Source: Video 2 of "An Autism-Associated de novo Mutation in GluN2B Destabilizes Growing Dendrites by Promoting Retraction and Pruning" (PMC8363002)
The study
The authors film living rat cortical neurons, grown in culture on a layer of astrocytes, and test what an autism-associated variant of GluN2B, a subunit of NMDA-type glutamate receptors, does to the behaviour of dendrites during development. The variant, 724t, is predicted to truncate the protein at amino acid 724, in the agonist-binding domain.

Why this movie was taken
It is the representative example of a neuron expressing the variant; a companion movie shows a neuron expressing wild-type GluN2B. The neuron, 7 days in vitro, was transfected at day 2 with GFP-tagged GluN2B 724t (GFP not shown) and tdTomato, which fills the cell. It also keeps its own normal GluN2B. Colours are an intensity scale for tdTomato, not separate markers. Single panel, labelled 724t at the start; confocal, 20x objective, one image every 3 min for about 4 h (80 frames). Scale bar 25 µm.

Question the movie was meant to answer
How do the terminal dendrites of a neuron expressing this variant change in length and number over 4 h?

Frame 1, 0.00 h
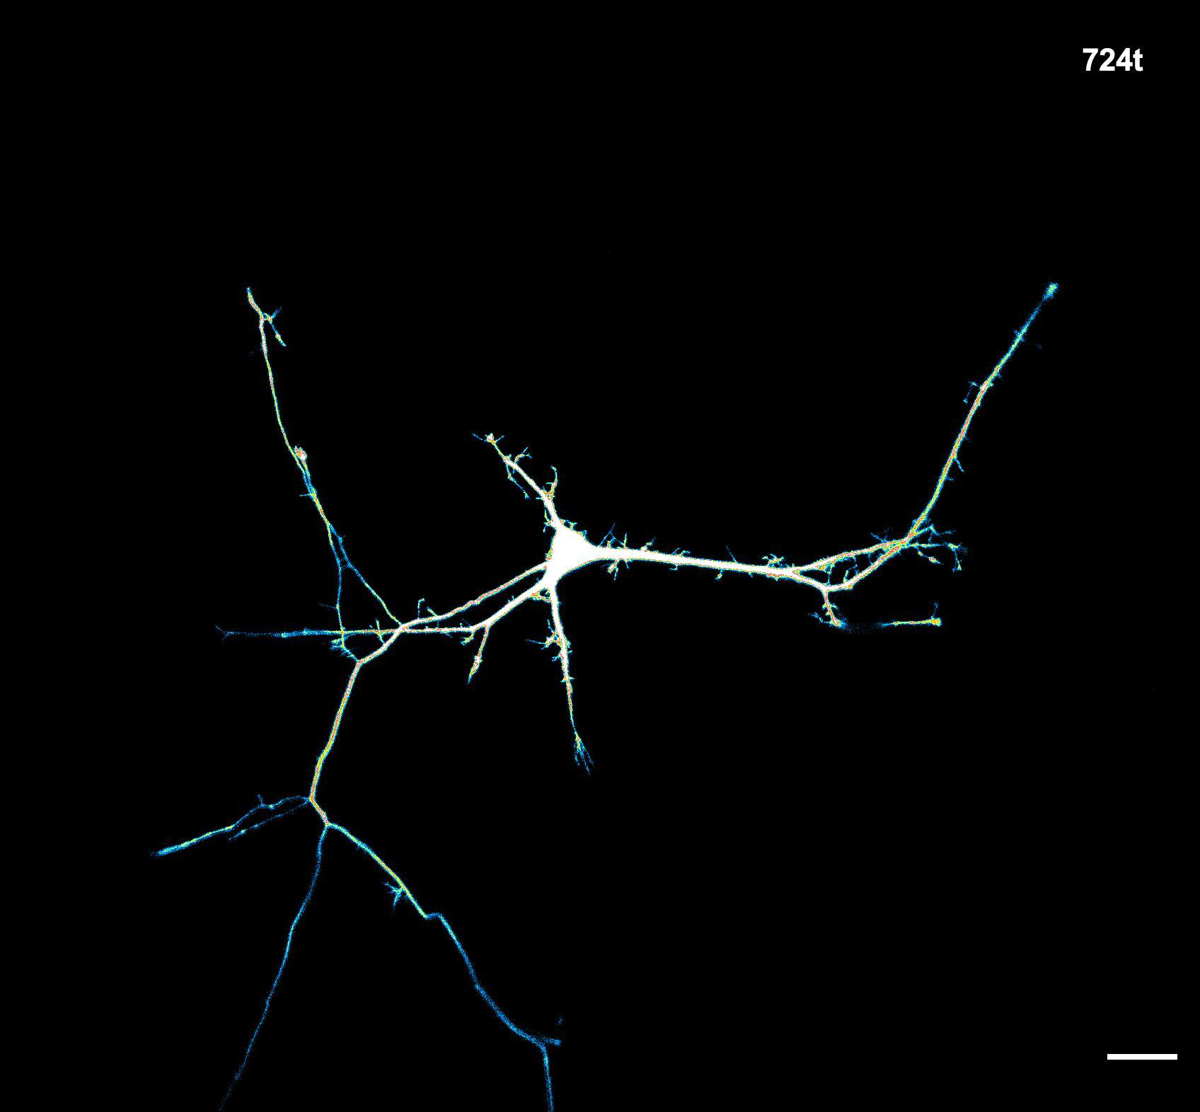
A young cortical neuron is building its dendritic tree, and its terminal dendrites, the segments beyond the last branch point, are where most remodelling is expected. In developing neurons generally, actin-rich filopodia probe for partners; most withdraw, and a few are stabilised, often by synaptic contact, and invaded by microtubules to become branches. NMDA receptors, two GluN1 plus two GluN2 subunits, pass calcium when glutamate binds during depolarisation, and that calcium can bias a tip toward growth, stability or retraction. A truncation at residue 724 should remove much of the agonist-binding domain's second half, the last transmembrane helix and the cytoplasmic tail. In other work the truncated subunit bound normal subunits but did not reach the surface or the dendrites, and restoring the helix and tail did not rescue it (PMC9873235). Because native GluN2B remains, the movie asks whether expressing the variant alters net growth.

At the start the cell looks healthy and polarised: several tapering dendrites leave an intact soma without the beading of a dying cell. Short filopodia stud the proximal shafts, and one dendrite below the soma ends in a fan of fine protrusions resembling a growth cone, so the arbor appears equipped to explore. The long, thin, sparsely studded process branching away on the far side probably includes the axon. tdTomato reports cytoplasmic volume, so the thinnest links may fall below detection. Growth or retraction cannot yet be judged.

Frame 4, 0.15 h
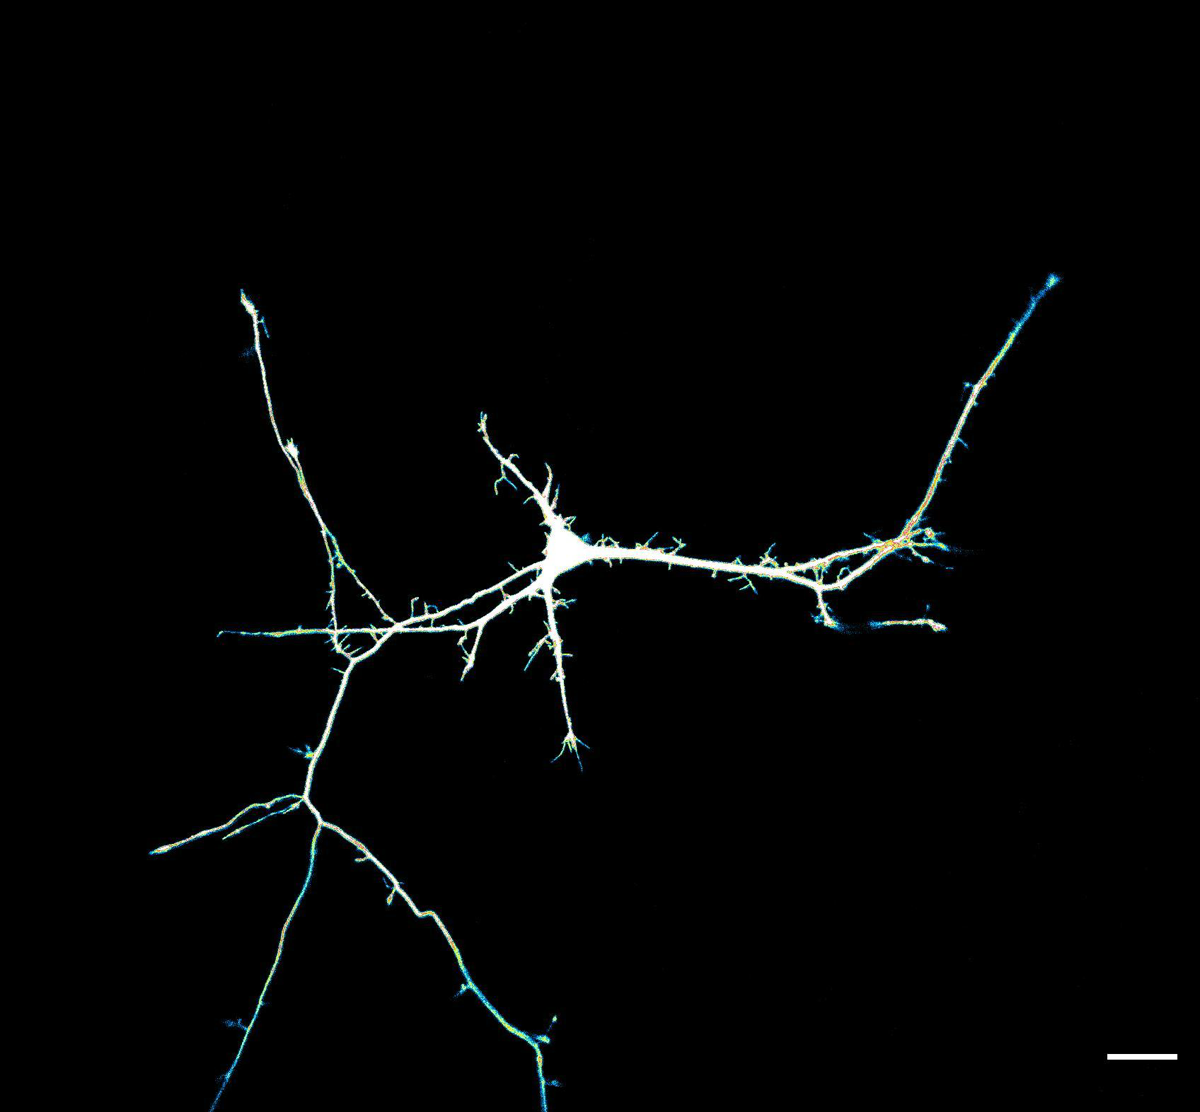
The neuron is exploring with its fine protrusions while its main branches hold their layout. In 9 minutes, the growth cone below the soma splays its filopodia, sends one farther out, then pulls it partly back, with little net advance of the dendrite. Such quick reversals fit actin assembly at filopodial tips competing with rearward actin flow, probably before microtubules consolidate any extension. A side filopodium on the same dendrite lengthens. The short dendrite on the opposite side of the soma turns its tip outward and gains a few micrometres, whereas a side twig near the end of the long, upward-running process shortens.

Variant expression therefore has not abolished protrusive motility, but this is too brief to reveal a net bias in terminal dendrites. tdTomato signal rises throughout the cell, so some apparently new protrusions on thin processes may simply have become detectable; the sparse studding I used to suggest an axon is weaker evidence than I thought.

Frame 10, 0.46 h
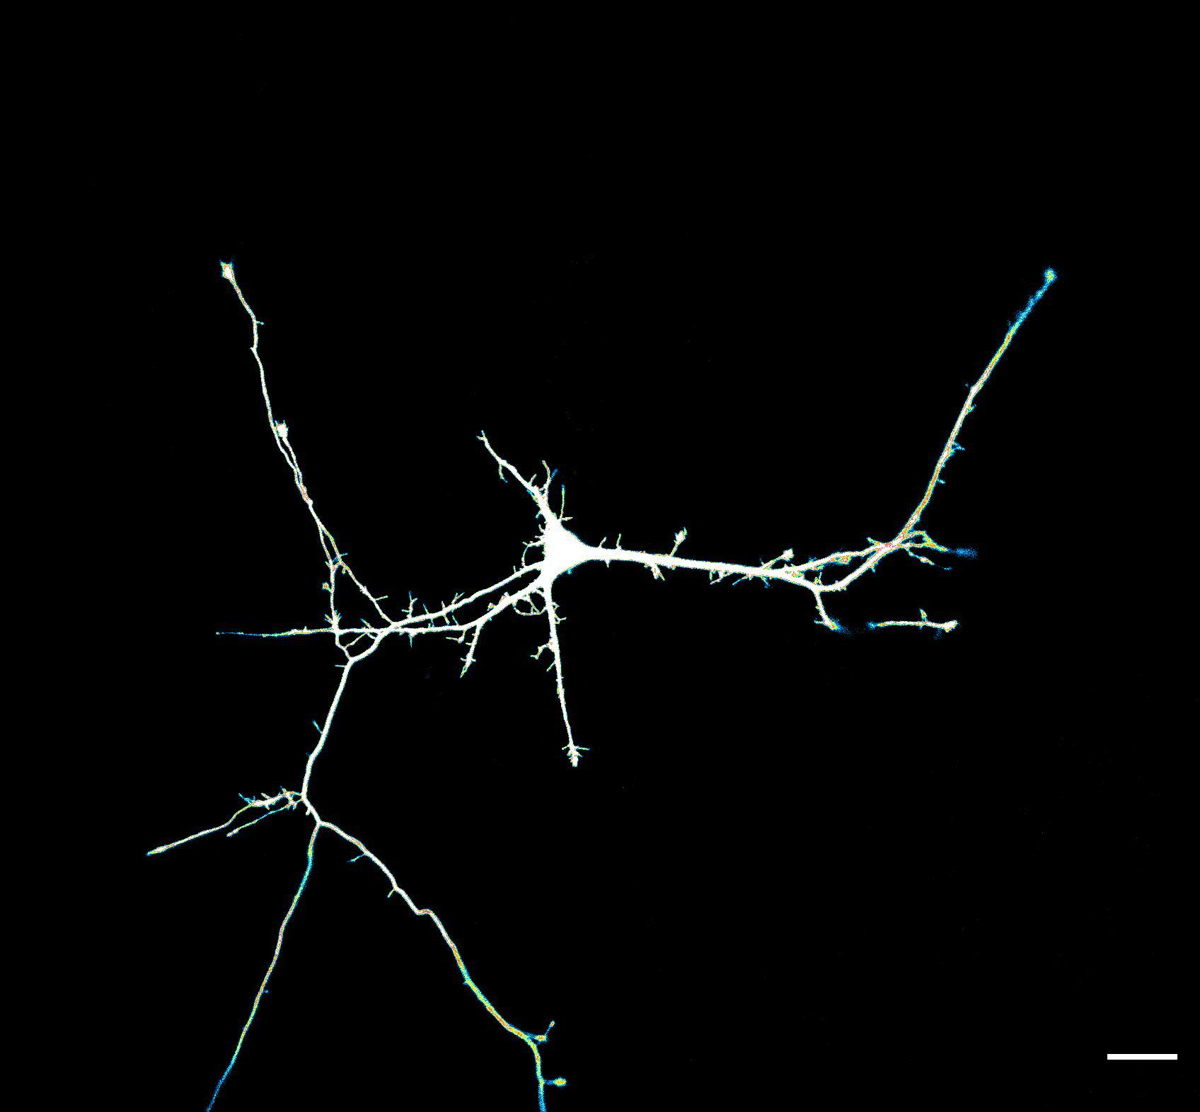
Several terminal dendrites are now gaining length while others withdraw, so the arbor remodels tip by tip rather than shifting as a whole. The long upward process advances about 11–13 µm in 18 min, mostly in the second half. Behind it, a second swollen tip moves about 8 µm along the same shaft, so what I called one process is probably two, the follower using the leader as a track.

On the thick dendrite across the soma, a branched filopodium fills out and lengthens into a knob-tipped side branch about 9 µm long, so the cell is already starting a new terminal dendrite.

Below the soma, the growth cone shortens its filopodia while its body moves about 5 µm into the ground they had probed. That fits microtubules and cytoplasm advancing behind an actin-rich front, though tdTomato cannot show either cytoskeleton. The short dendrite opposite pulls back several micrometres, undoing its earlier gain.

A cluster of filopodia appears beside a branch point in the lower arbor, either a nascent branch or a growth-cone-like wave of actin moving along the shaft. The variant has not blocked elongation or branch initiation so far; whether these gains last is unknown.

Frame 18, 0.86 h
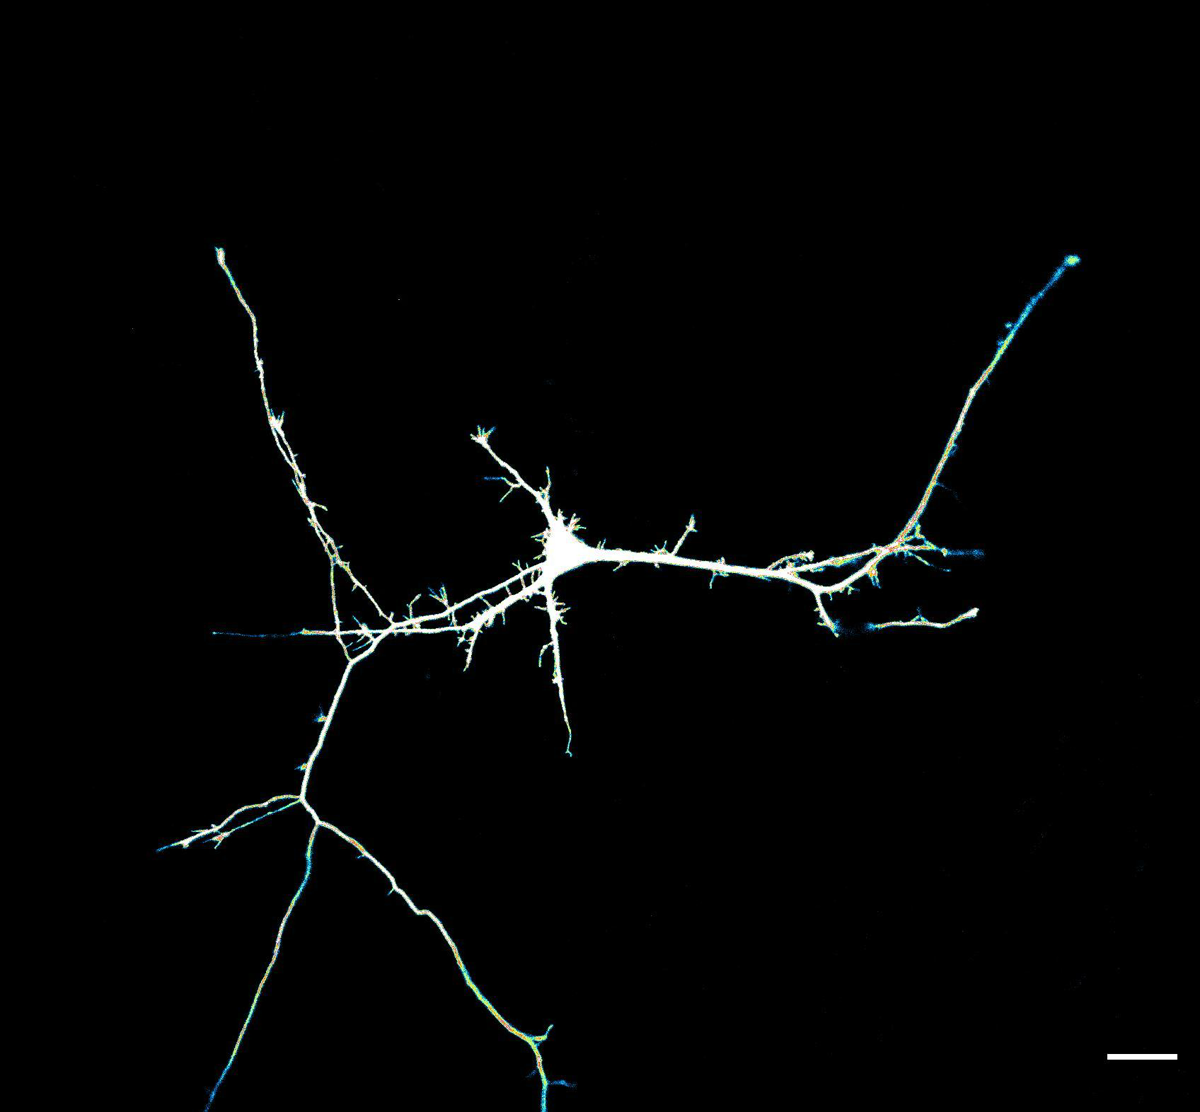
The arbor is splitting further into tips that advance and tips that withdraw. The growth cone below the soma folds its filopodia by about 0.66 h, then the last 10 µm of shaft thins to a thread, although the tip recedes only about 3 µm. Cytoplasm is leaving before length is lost, so its earlier advance was probably not secured by stable microtubules, as I had suggested. The short dendrite opposite does the reverse, building a splayed growth cone with little gain in length.

The filopodial cluster in the lower arbor runs about 20 µm outward in some 12 min and then stalls. That favours a travelling actin-rich wave over a branch emerging in place, though a second tip crawling along its neighbour remains possible. The leading tip there thins and shortens slightly.

Across the soma, two terminal dendrites each gain 8–9 µm, while the long upward process slows. Elongation therefore persists with the variant, alongside possible early retraction.

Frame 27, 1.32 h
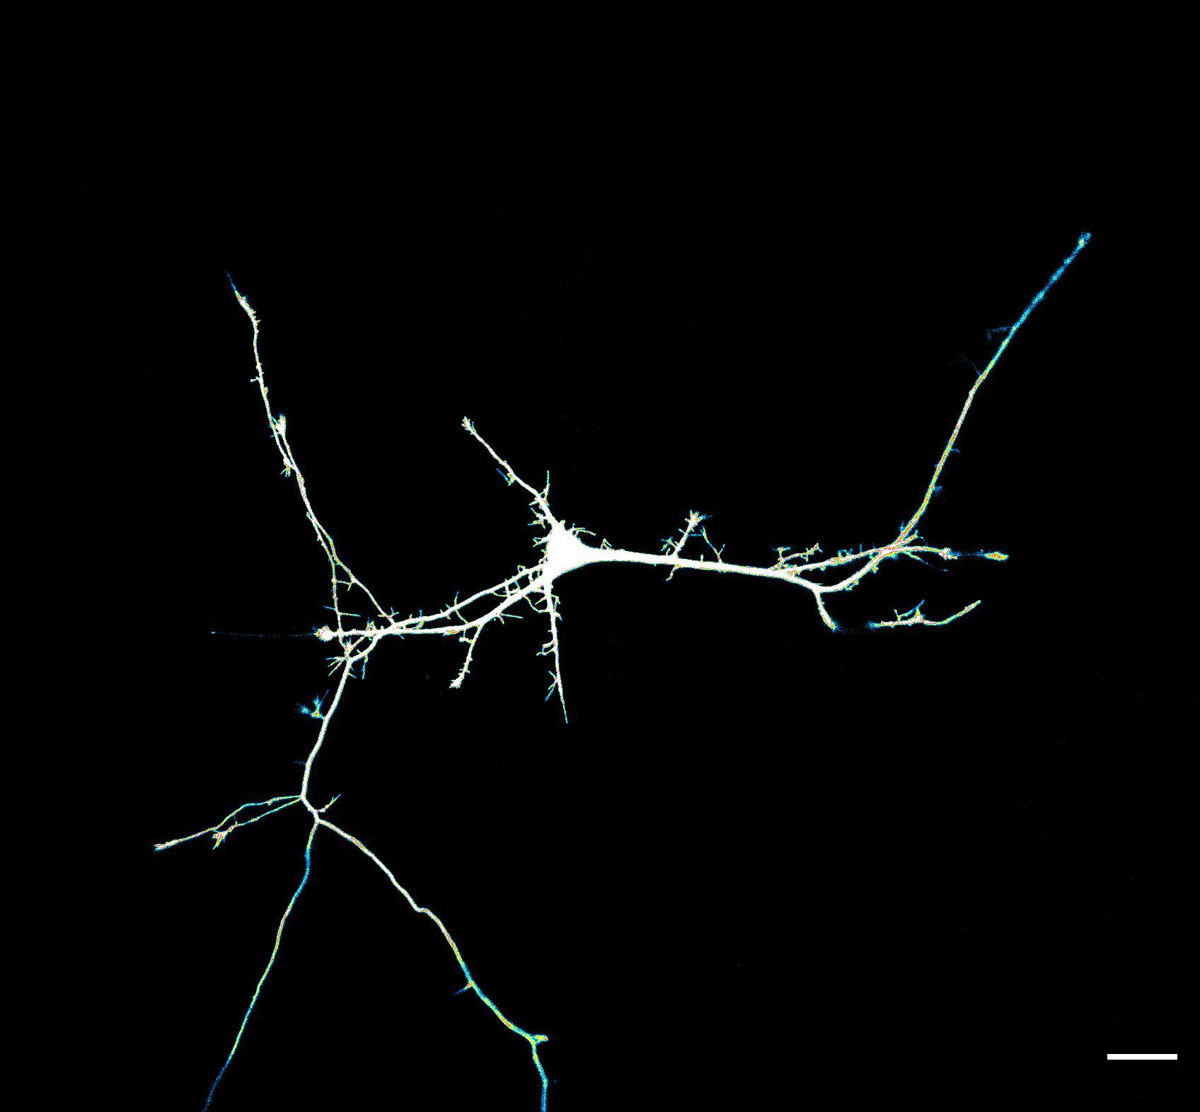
The arbor is now withdrawing several tips while others still grow. The dendrite below the soma holds its thinned end until about 1.16 h, then shortens roughly 11 µm, supporting cytoplasmic emptying as a prelude to retraction. The long upward process follows a similar course, losing about 9 µm of tip and most of its earlier gain while a swollen body slides farther back. The dendrite running away from the soma beside it gathers cytoplasm into a bulb that moves back several micrometres behind a persisting thread, probably a retraction fibre.

Elongation continues elsewhere: the short dendrite opposite gains about 7 µm early and holds it, and two terminal dendrites across the soma gain 8–10 µm. A swelling with filopodia also travels some 30 µm outward along a proximal dendrite in about 15 min, averaging 2 µm/min, the speed reported for actin waves in cultured hippocampal neurites (PMC4805541). A side branch near its path lengthens about 8 µm, though a causal link is a guess. Farther out beside the lower shaft, one filopodial cluster flares and collapses by about 1.2 h, while a second, at a site that already bore filopodia at 0.86 h, swells into a splayed outgrowth, perhaps a nascent branch. One cell cannot attribute the losses to the variant.

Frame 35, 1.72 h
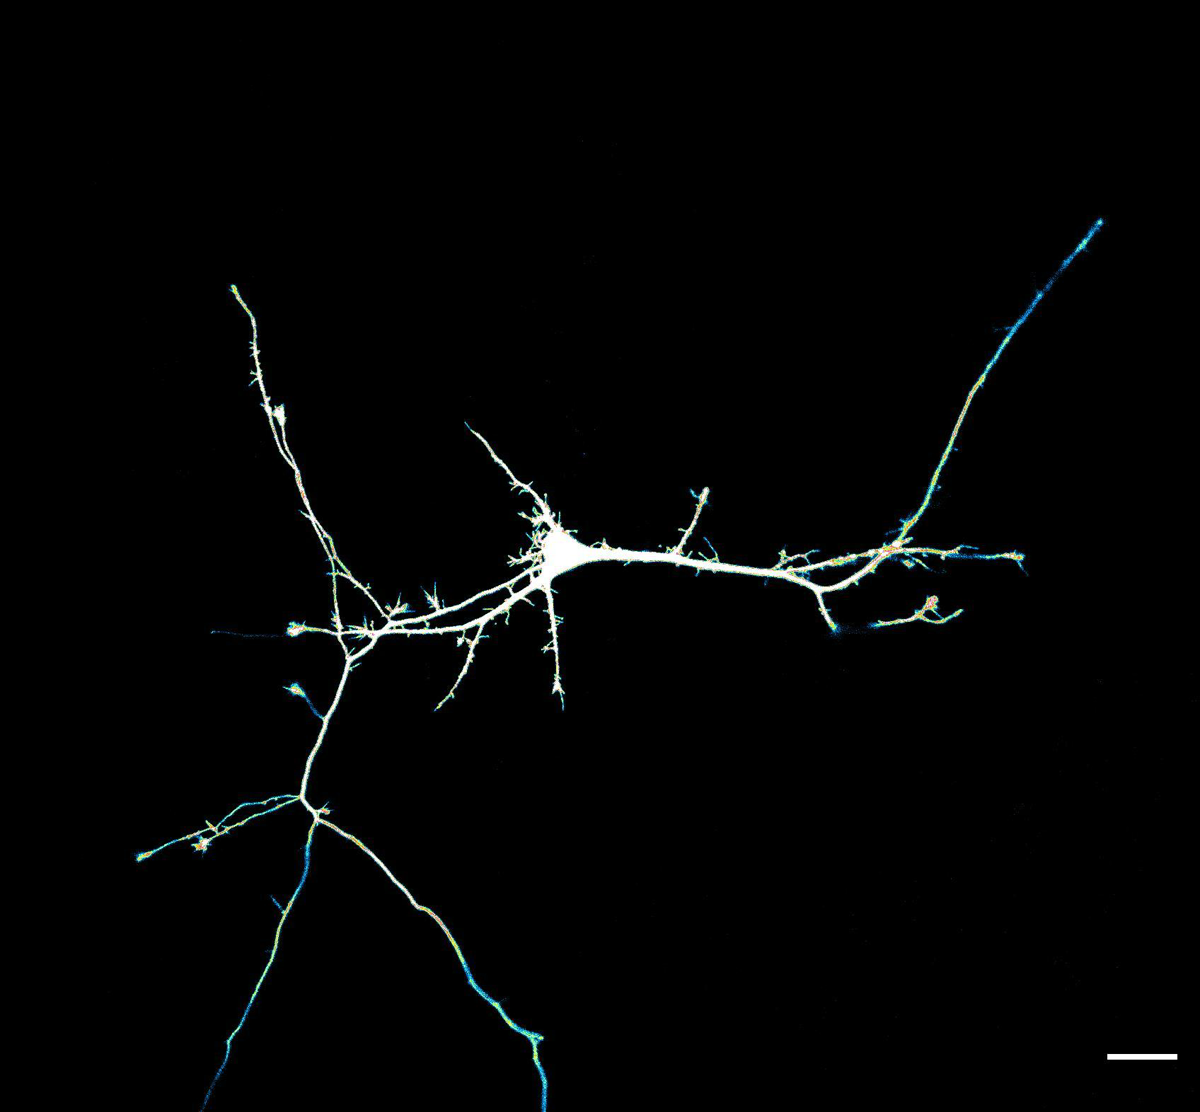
The arbor is forming two new branches and extending several terminal dendrites, though other tips lose ground. Beside the lower shaft, the splayed outgrowth condenses into a growth cone that moves out on a thin stalk, ending about 15 µm away. The stalk is dim, so little cytoplasm has followed, and the branch is probably still reversible. On the short, isolated-looking dendrite across the soma, filopodia at mid-shaft likewise gather into a swelling from about 1.4 h and leave the shaft as a growth cone some 8 µm out, forking the dendrite; the older tip beyond the fork meanwhile withdraws about 7 µm. The two arms may compete for material, but that is a guess.

The bulb I read as retracting moves about 11 µm back outward along its persisting thread, so that thread may serve as an adhesive track for regrowth. A short dendrite near the soma gains about 10 µm, mostly late, while across the soma a side branch gains about 9 µm and two tips gain 6–7 µm.

The dendrite opposite collapses its growth cone into a fine extension by 1.47 h, then loses roughly 12 µm. The dendrite below the soma and the long upward process each lose about 5 µm more. Expressing the variant therefore still permits branch initiation; persistence remains the open question.

